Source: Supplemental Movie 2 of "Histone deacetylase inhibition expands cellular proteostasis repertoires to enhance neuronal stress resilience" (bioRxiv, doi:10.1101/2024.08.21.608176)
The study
The authors use the PVD sensory neuron of living C. elegans to ask how neurons handle membrane trafficking stress and protein folding stress, and what the SIN-3/histone deacetylase complex does in this.

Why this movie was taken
It compares receptor traffic in three genotypes, one per row: wild type (top), rab-10 mutant (middle), rab-10 sin-3 double mutant (bottom). RAB-10 marks recycling endosomes; SIN-3 is a scaffold for histone deacetylases. Columns: composite (left), DMA-1::GFP alone in grey (middle), mScarlet::RAB-7 alone in grey (right). In the composite, DMA-1, a transmembrane receptor that promotes dendrite branching, is green; RAB-7, a late endosome marker, is red; overlap looks yellow. The view is the PVD cell soma and proximal primary dendrite, anterior left, dorsal up, in anaesthetised L4 animals, at a single focal plane on a spinning disk microscope. Two-colour images every 600 ms; no clock is printed. Scale bar 5 µm. The plain green area at the far right and the black corners are not image data.

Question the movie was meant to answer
Where are DMA-1 and RAB-7 in the soma and primary dendrite, how do they move, how far do they overlap, and does this differ between genotypes?

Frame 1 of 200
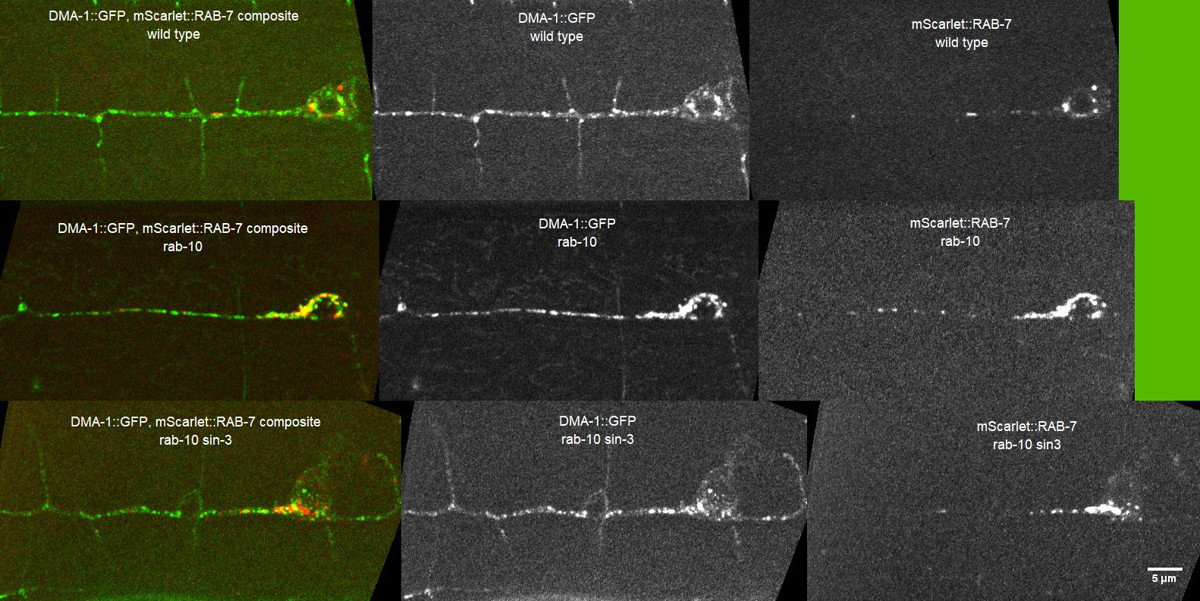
PVD is a touch-sensing neuron that spreads a branched dendrite beneath the skin. Its soma makes DMA-1 and ships it in vesicles along the primary dendrite; from other work, surface DMA-1 binds a skin-derived ligand complex that drives branching. RAB-10 normally helps deliver DMA-1 to the dendrite membrane, and without it the receptor is held in intracellular vesicles [PMC4578882], while RAB-7 marks late endosomes, the usual route to lysosomes. The movie asks where DMA-1 goes without RAB-10, and whether also removing SIN-3 changes that.

The wild-type neuron distributes DMA-1 widely: the receptor lines the primary dendrite as a nearly continuous signal with puncta, extends into several side branches and surrounds the dark nucleus. Its RAB-7 compartments are few, mostly perinuclear, and only some contain DMA-1.

The rab-10 neuron holds DMA-1 in dense clusters in the soma and proximal dendrite that largely coincide with RAB-7. Its dendrite carries broken stretches of receptor and few labelled branches: only a faint, thin process crosses it, consistent with DMA-1 diverted into late endosomes instead of reaching the surface.

The double mutant is intermediate: RAB-7 still crowds the dendrite's base, but DMA-1 is more separate from it, outlines the soma and enters branches, suggesting partly restored delivery. This is one animal per genotype, and one frame cannot show movement.

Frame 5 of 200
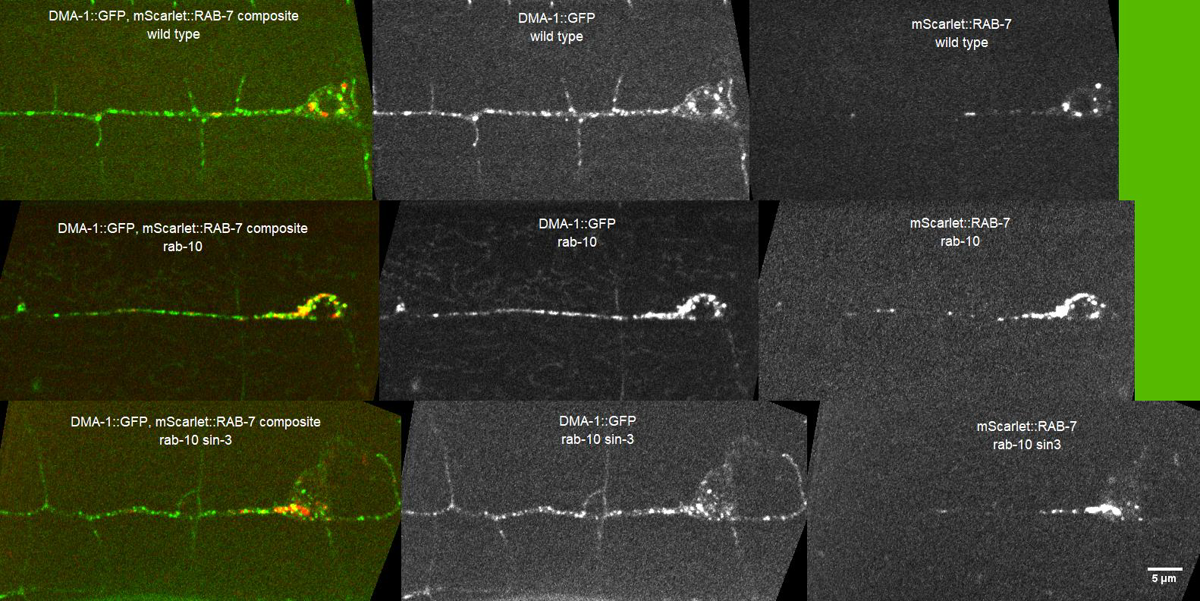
In the rab-10 neuron, late endosomes are moving along the primary dendrite in both directions. Over these 2.4 s, a RAB-7 compartment at the edge of the proximal cluster pulls away anteriorly by about 2 µm. Farther out, another punctum runs anteriorly until it can no longer be told apart from its neighbour, through fusion or simply overlap, while a third starts late and moves about 1 µm back toward the soma. Directed steps near 1 µm/s suit microtubule motors, probably kinesin and dynein acting in opposition, better than diffusion. Late endosomes that accumulate without RAB-10 are therefore not all immobile, although the main cluster stays put.

The wild-type neuron keeps its two distinct dendritic RAB-7 compartments nearly stationary. One compartment in its ventral soma brightens in the last two frames, probably by moving into the focal plane. The double mutant's crowded RAB-7 cluster shows no movement I can follow confidently. DMA-1's overall distribution is unchanged in all three, so the genotype differences noted earlier persist.

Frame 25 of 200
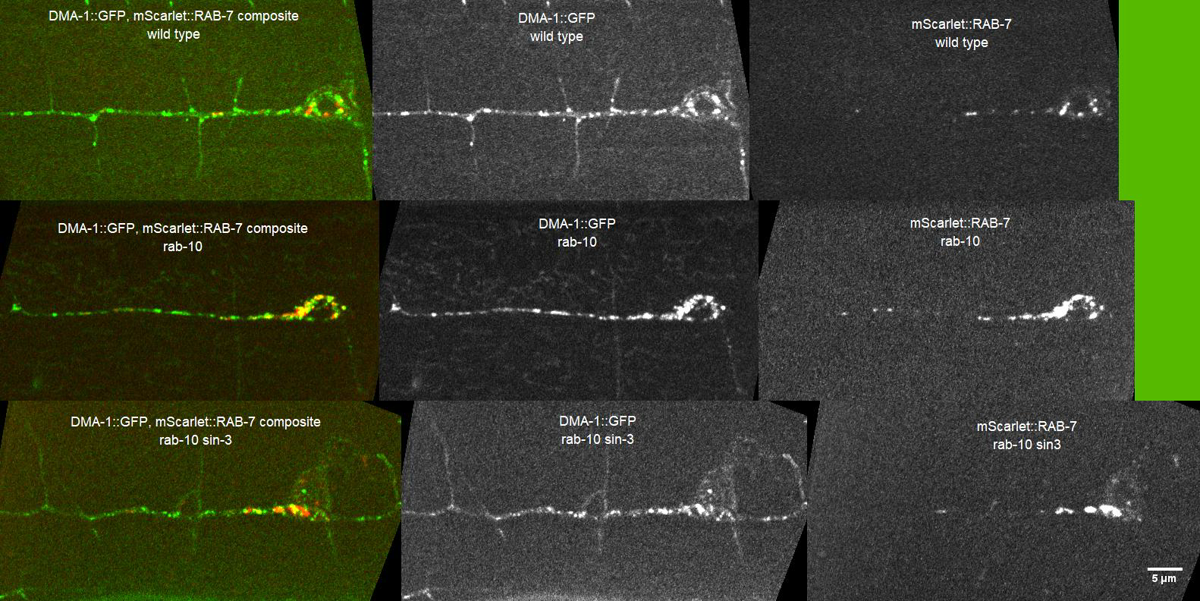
In the rab-10 neuron, late endosomes run several micrometres in both directions and can reverse. The body that left the proximal cluster earlier travels on anteriorly, covering about 6 µm in 6 s, then turns and comes about 4 µm back toward the soma by the end. Another RAB-7 body, moving toward the soma, meets it on the way, and the two then part. Faint DMA-1 travels with the body that turns back, so receptor sits in, or closely attached to, this late endosome. Later a further body leaves the cluster. Speeds near 1 µm/s and the reversal suit opposing motors on one endosome. The proximal cluster loosens into a beaded row as bodies depart, while the pair farther out stays put, perhaps anchored or between runs.

In the double mutant, a RAB-7 body detaches from the front of the main cluster about halfway through, moves 2–3 µm anteriorly and comes to rest against the leading body. The late endosome pool at the dendrite's base is therefore not a fixed aggregate, and DMA-1 still only partly overlaps it.

The wild-type neuron keeps its dendritic RAB-7 compartments nearly in place and its branch DMA-1 unchanged, while its perinuclear compartments rearrange.

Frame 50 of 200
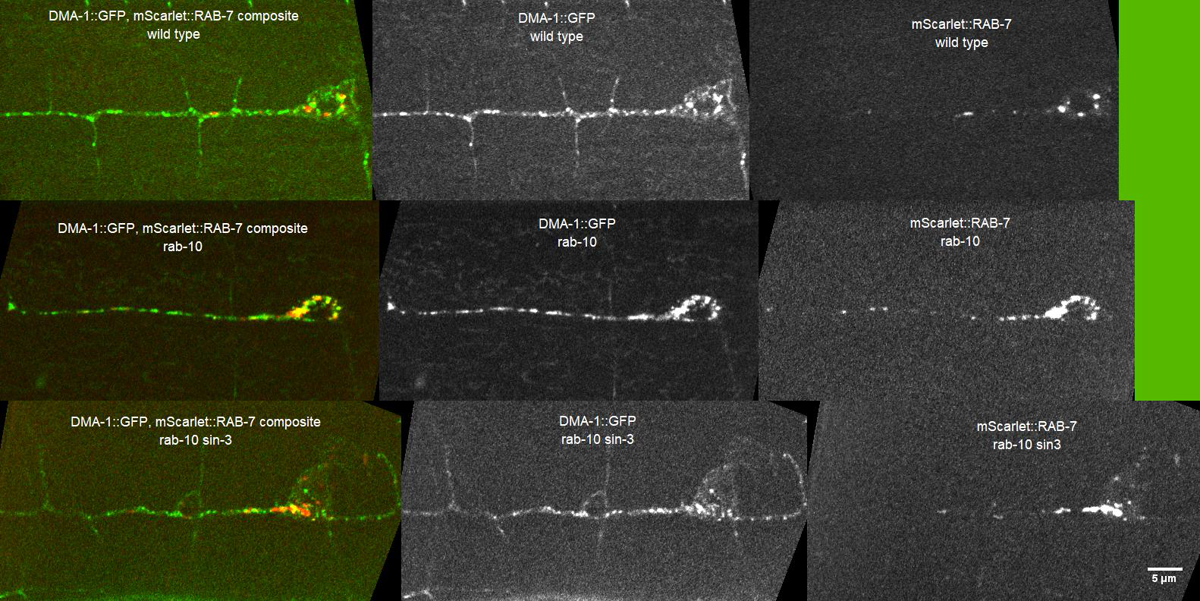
In the double mutant, a late endosome carrying DMA-1 is now being moved out of the soma region into the dendrite. A small RAB-7 body separates from the anterior group about 7 s before the end and travels steadily away from the soma, covering about 7 µm near 1 µm/s. A DMA-1 punctum moves with it, so receptor rides in this late endosome. In wild-type PVD the anterior dendrite's microtubules are mostly minus-end-out [PMC4669152], so dynein could drive this outward run if that polarity is kept here. Loss of RAB-10 and SIN-3 together still permits such runs. It is heading toward a RAB-7 compartment that has not moved, so mobile and paused late endosomes share this dendrite.

The rab-10 neuron shows stop-and-go movement: a RAB-7 body advances about 2 µm anteriorly, stalls for roughly 8 s, then drifts slightly back, while the outer pair remains parked. In its distal dendrite a DMA-1 punctum without detectable RAB-7 runs anteriorly by about 6 µm in under 4 s, so some receptor also travels outside late endosomes.

The wild-type neuron is not static: its far dendritic RAB-7 compartment drifts about 2 µm toward the soma, and one faint body runs about 4 µm anteriorly in some 2.4 s. The main compartment and the dark nucleus stay in place.

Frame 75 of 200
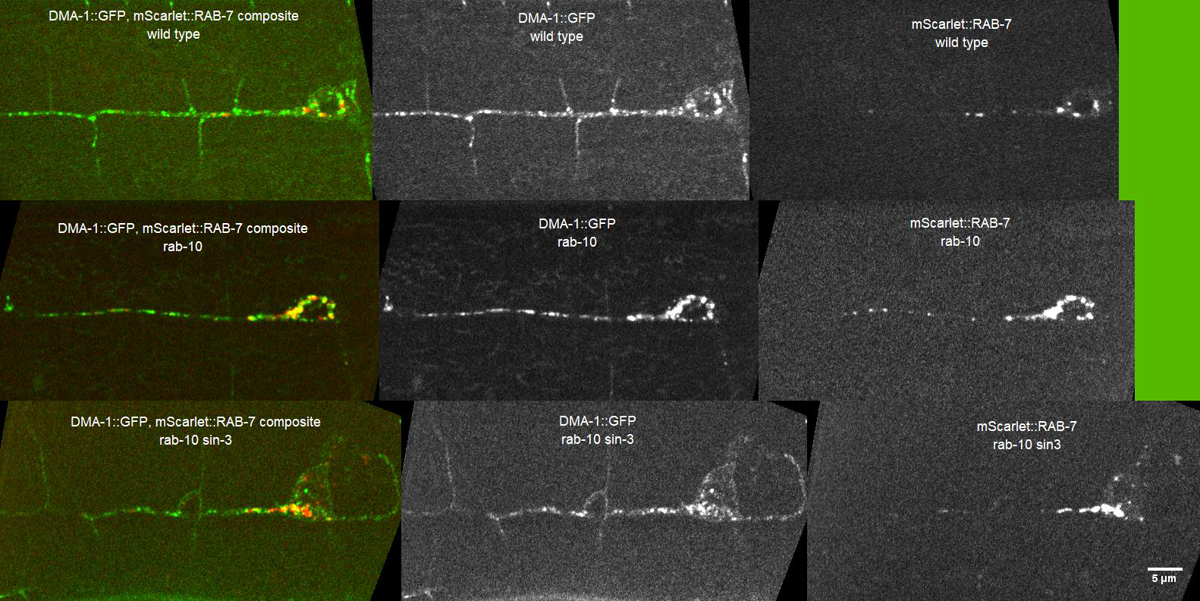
In the double mutant, the late endosome carried out of the soma region continues its long run without a stop. It reaches the parked RAB-7 compartment on the dendrite about 7 s in, overlaps it briefly and carries on anteriorly, covering about 15 µm in these 15 s and about 22 µm since it left the anterior group, all near 1 µm/s. DMA-1 keeps moving with it. The simplest reading is a motor-driven endosome passing a tethered one, though an exchange of movers is possible.

The rab-10 neuron shows an equally clear outward run. A RAB-7 body leaves the proximal row, passes the body paused ahead of it, and covers about 11 µm in some 7 s, near 1.5 µm/s, before parking for the rest of the interval. Little DMA-1 can be detected on it, so late endosomes differ in cargo. An outer body drifts about 1 µm toward the soma. DMA-1 still coincides with RAB-7 at the front of the proximal cluster. Fast outward transport therefore survives loss of RAB-10.

In the wild-type neuron, the elongated main RAB-7 compartment divides in two: the larger part creeps about 1.5 µm toward the soma while the other stays, so this was probably two touching endosomes. Dimmer anterior DMA-1 in the double mutant is probably focus, not receptor loss.

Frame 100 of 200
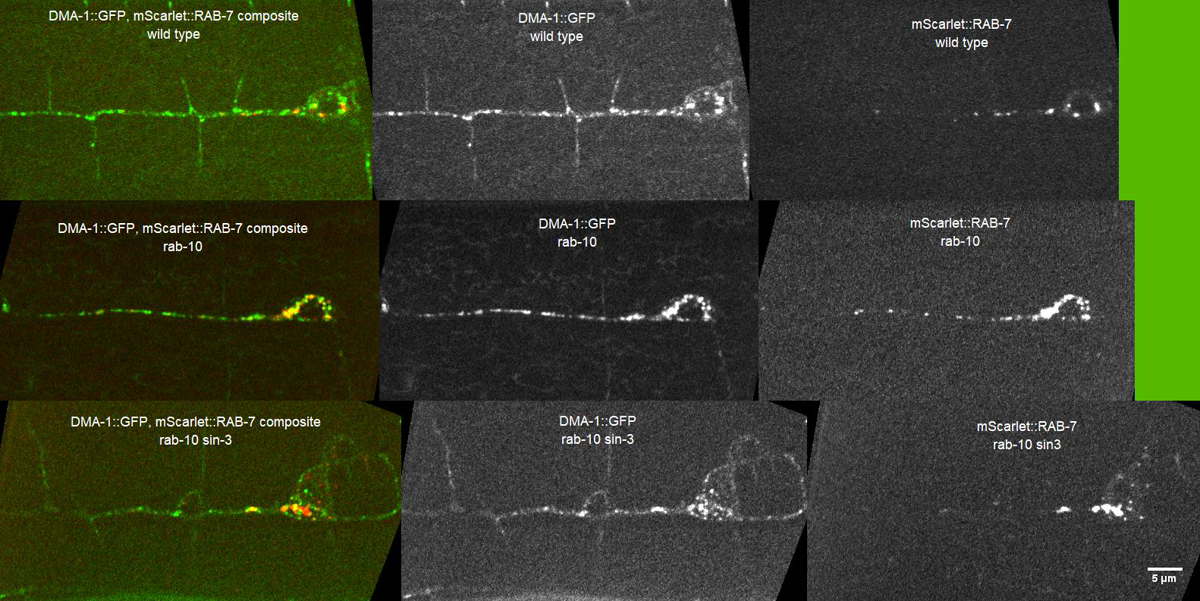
In the double mutant, a late endosome docks at a DMA-1-rich site at the dendrite's base. A RAB-7 body in the proximal row moves about 2 µm anteriorly, meets the stationary leading one about 7 s in, and the two become a single compact body, leaving a gap before the soma cluster. They may have fused or only docked. The arriving body is rich in RAB-7 with comparatively little DMA-1, whereas receptor already lay at the meeting place and hardly increases there. The stronger overlap therefore comes mainly from RAB-7 arriving beside receptor, and need not mean that receptor has newly entered a late endosome.

In the rab-10 neuron, a RAB-7 body ahead of the proximal row pauses for several seconds, then steps about 2 µm anteriorly within roughly 2.4 s. One farther out stays parked throughout, so regulated or tethered pausing seems likelier than a general motor failure. The DMA-1-rich soma cluster persists.

The wild-type neuron moves its late endosomes toward the soma. The larger part of its main dendritic RAB-7 compartment travels about 2 µm, then divides near 10 s, and the two pieces end roughly 3 and 4 µm closer to the soma than the parent began. One perinuclear body moves about 2 µm toward the dendrite's base. Branch DMA-1 remains in place.

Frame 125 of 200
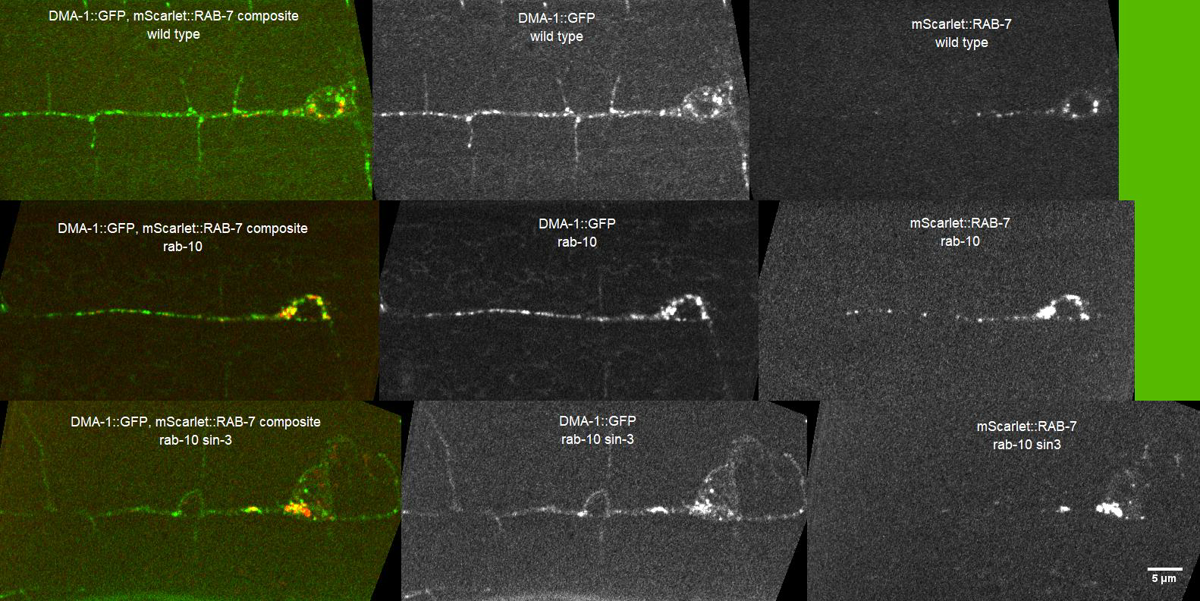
In the rab-10 neuron, a late endosome group shuttles back and forth rather than making net progress. The outermost RAB-7 bodies move about 2 µm toward the soma in the first few seconds, pause together, then return anteriorly by 2–3 µm and end as two close-set bodies. Opposing motors acting on the same compartments could explain the reversal; the final pair could reflect fission, or two touching endosomes drawing apart. The next two bodies toward the soma stay parked for the full 15 s, so neighbours on the same dendrite are controlled individually. Nearer the soma, late in the interval, a body leaves the proximal row and runs about 4 µm anteriorly, with DMA-1 moving alongside. DMA-1 remains concentrated in the soma cluster.

In the double mutant, the RAB-7 body formed by the earlier merger stays single at its DMA-1-rich site, favouring fusion or stable docking over a passing encounter. DMA-1 and RAB-7 overlap more in the compact basal cluster, although focus may contribute, while receptor still lines branches.

The wild-type neuron again rearranges mainly its perinuclear late endosomes, leaving its DMA-1 distribution unchanged.

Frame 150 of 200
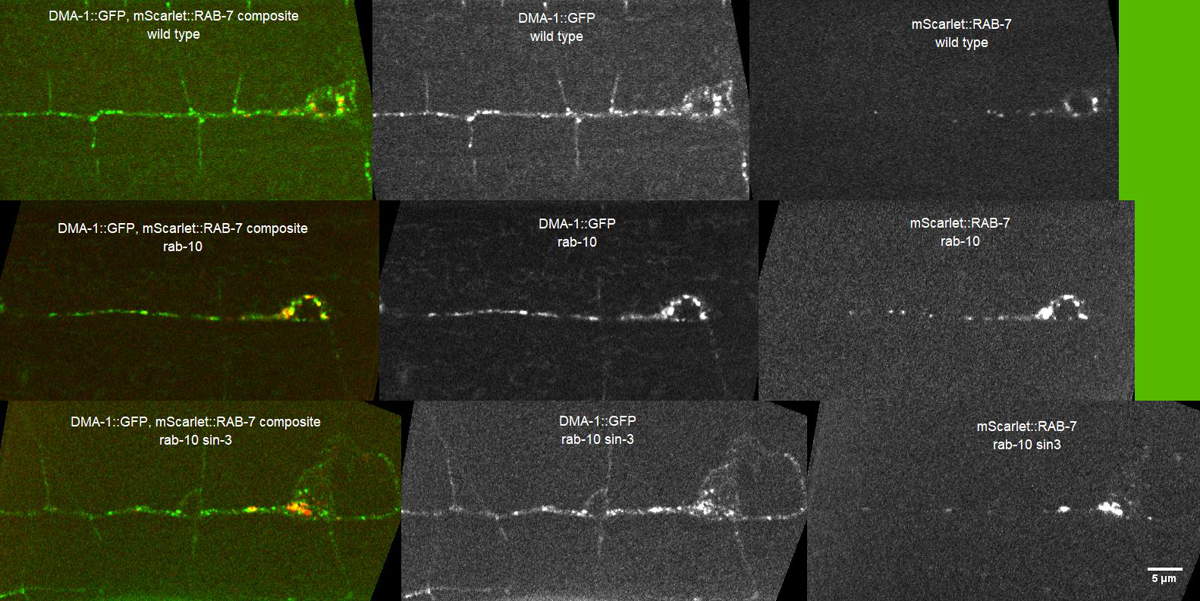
In the rab-10 neuron, a late endosome makes a sustained run back toward the soma. One of the two close-set outermost RAB-7 bodies leaves its partner behind, moves about 2 µm, pauses for some 2 s, then runs on, reaching a parked neighbour about 9 s in. The two are briefly indistinguishable, after which a RAB-7 body leaves on the soma side and keeps going, for about 7 µm in all at an average near 0.5 µm/s. The partner stays where it was, so the outer pair has come apart for good. If microtubules here are minus-end-out as in wild-type PVD [PMC4669152], kinesin would be the likelier motor for this direction. The runner probably passed the parked endosome, but exchange of movers is possible. This mirrors the outward passages seen in both mutants, so a parked endosome need not block traffic.

In the double mutant, the merged RAB-7 body persists with its DMA-1. Receptor returns to view along the anterior dendrite and branches while the basal cluster looks looser, supporting focus as the cause of the earlier dimming and apparent extra overlap.

The wild-type neuron moves two dendritic RAB-7 bodies slowly toward the soma, by about 2 and 3 µm. A DMA-1 punctum lacking RAB-7 also travels about 3 µm somaward in some 6 s, so receptor moves outside late endosomes there. Branch DMA-1 stays in place.

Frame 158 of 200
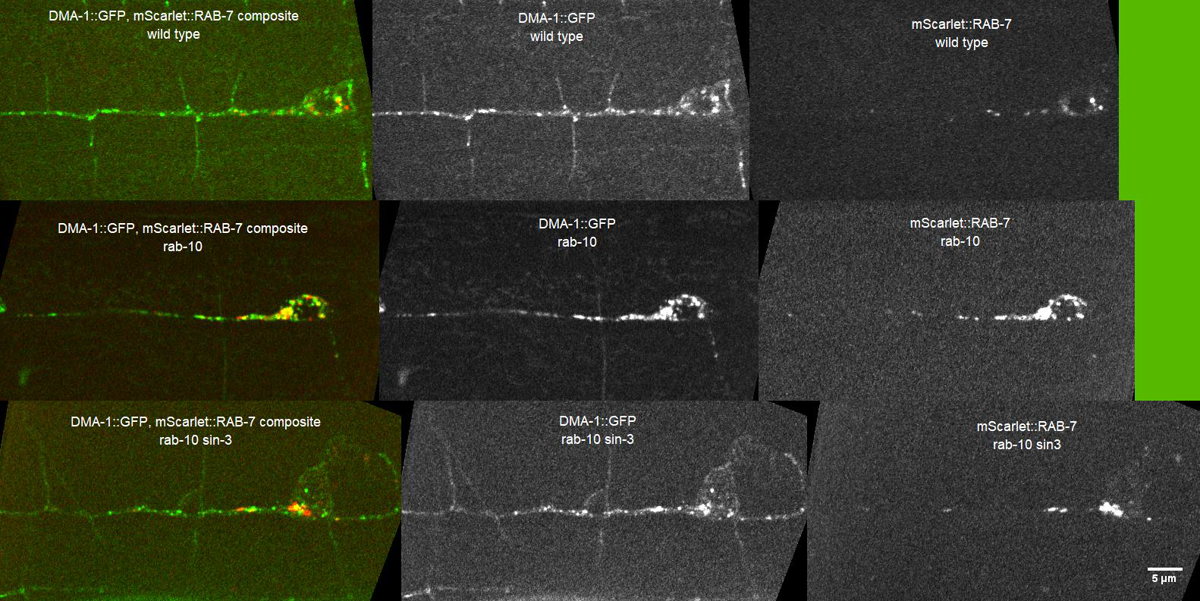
In the rab-10 neuron, the soma's DMA-1-rich compartments prove to extend beyond the perinuclear ring, while the endosome returning from the distal dendrite finishes its run. That RAB-7 body moves on by 2–3 µm in the first 3 s and comes to rest at its next parked neighbour. Over the same few seconds, puncta appear across part of the nuclear area and both DMA-1 and RAB-7 brighten in the proximal dendrite, while the distal dendrite dims. This abrupt joint change across the cell fits a focus shift better than a sudden wave of transport, so the apparent gain and loss of compartments should not be scored as traffic. The faint, thin process crossing the primary dendrite remains labelled in the new plane.

In the double mutant, the merged RAB-7 body lengthens along the dendrite and ends as two close-set parts 1–2 µm apart. This weakens stable fusion and favours docking, though fission is possible. The leading part is rich in RAB-7 while DMA-1 stays mainly with the trailing part, so the overlap is less complete.

Wild-type DMA-1 still lines its dendrite and branches, while perinuclear RAB-7 dims, perhaps through focus.

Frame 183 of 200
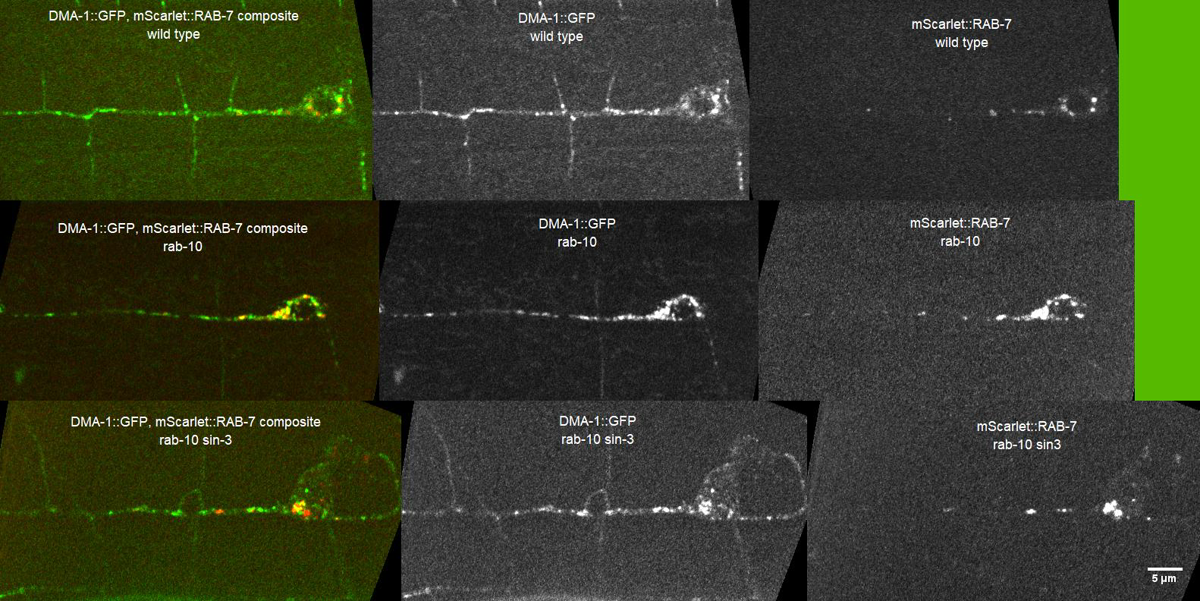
In the double mutant, the merged late endosome comes apart for good. Its leading part moves anteriorly by about 3 µm, mostly in the first 5 s, then parks for about 10 s, while the trailing RAB-7 stays near its starting place. This extends the separation seen earlier and fits docked endosomes pulled apart by a motor, although fission remains possible. The departing body is RAB-7-rich with little DMA-1, whereas receptor stays around the trailing one, so these compartments differ in cargo, as the arriving and resident bodies did before they joined.

In the rab-10 neuron, two late endosomes move toward the soma and join parked neighbours. A small distal RAB-7 body travels about 2 µm in some 5 s, and the two form one compact spot that stays put for at least 7 s, through docking or fusion. Nearer the soma, another body covers about 4 µm in roughly 7 s, with a DMA-1 punctum moving alongside, and reaches the bright body ahead of the cluster. Receptor-bearing late endosomes can thus return toward the soma without RAB-10.

Wild-type branch DMA-1 and the main dendritic RAB-7 compartment stay in place.

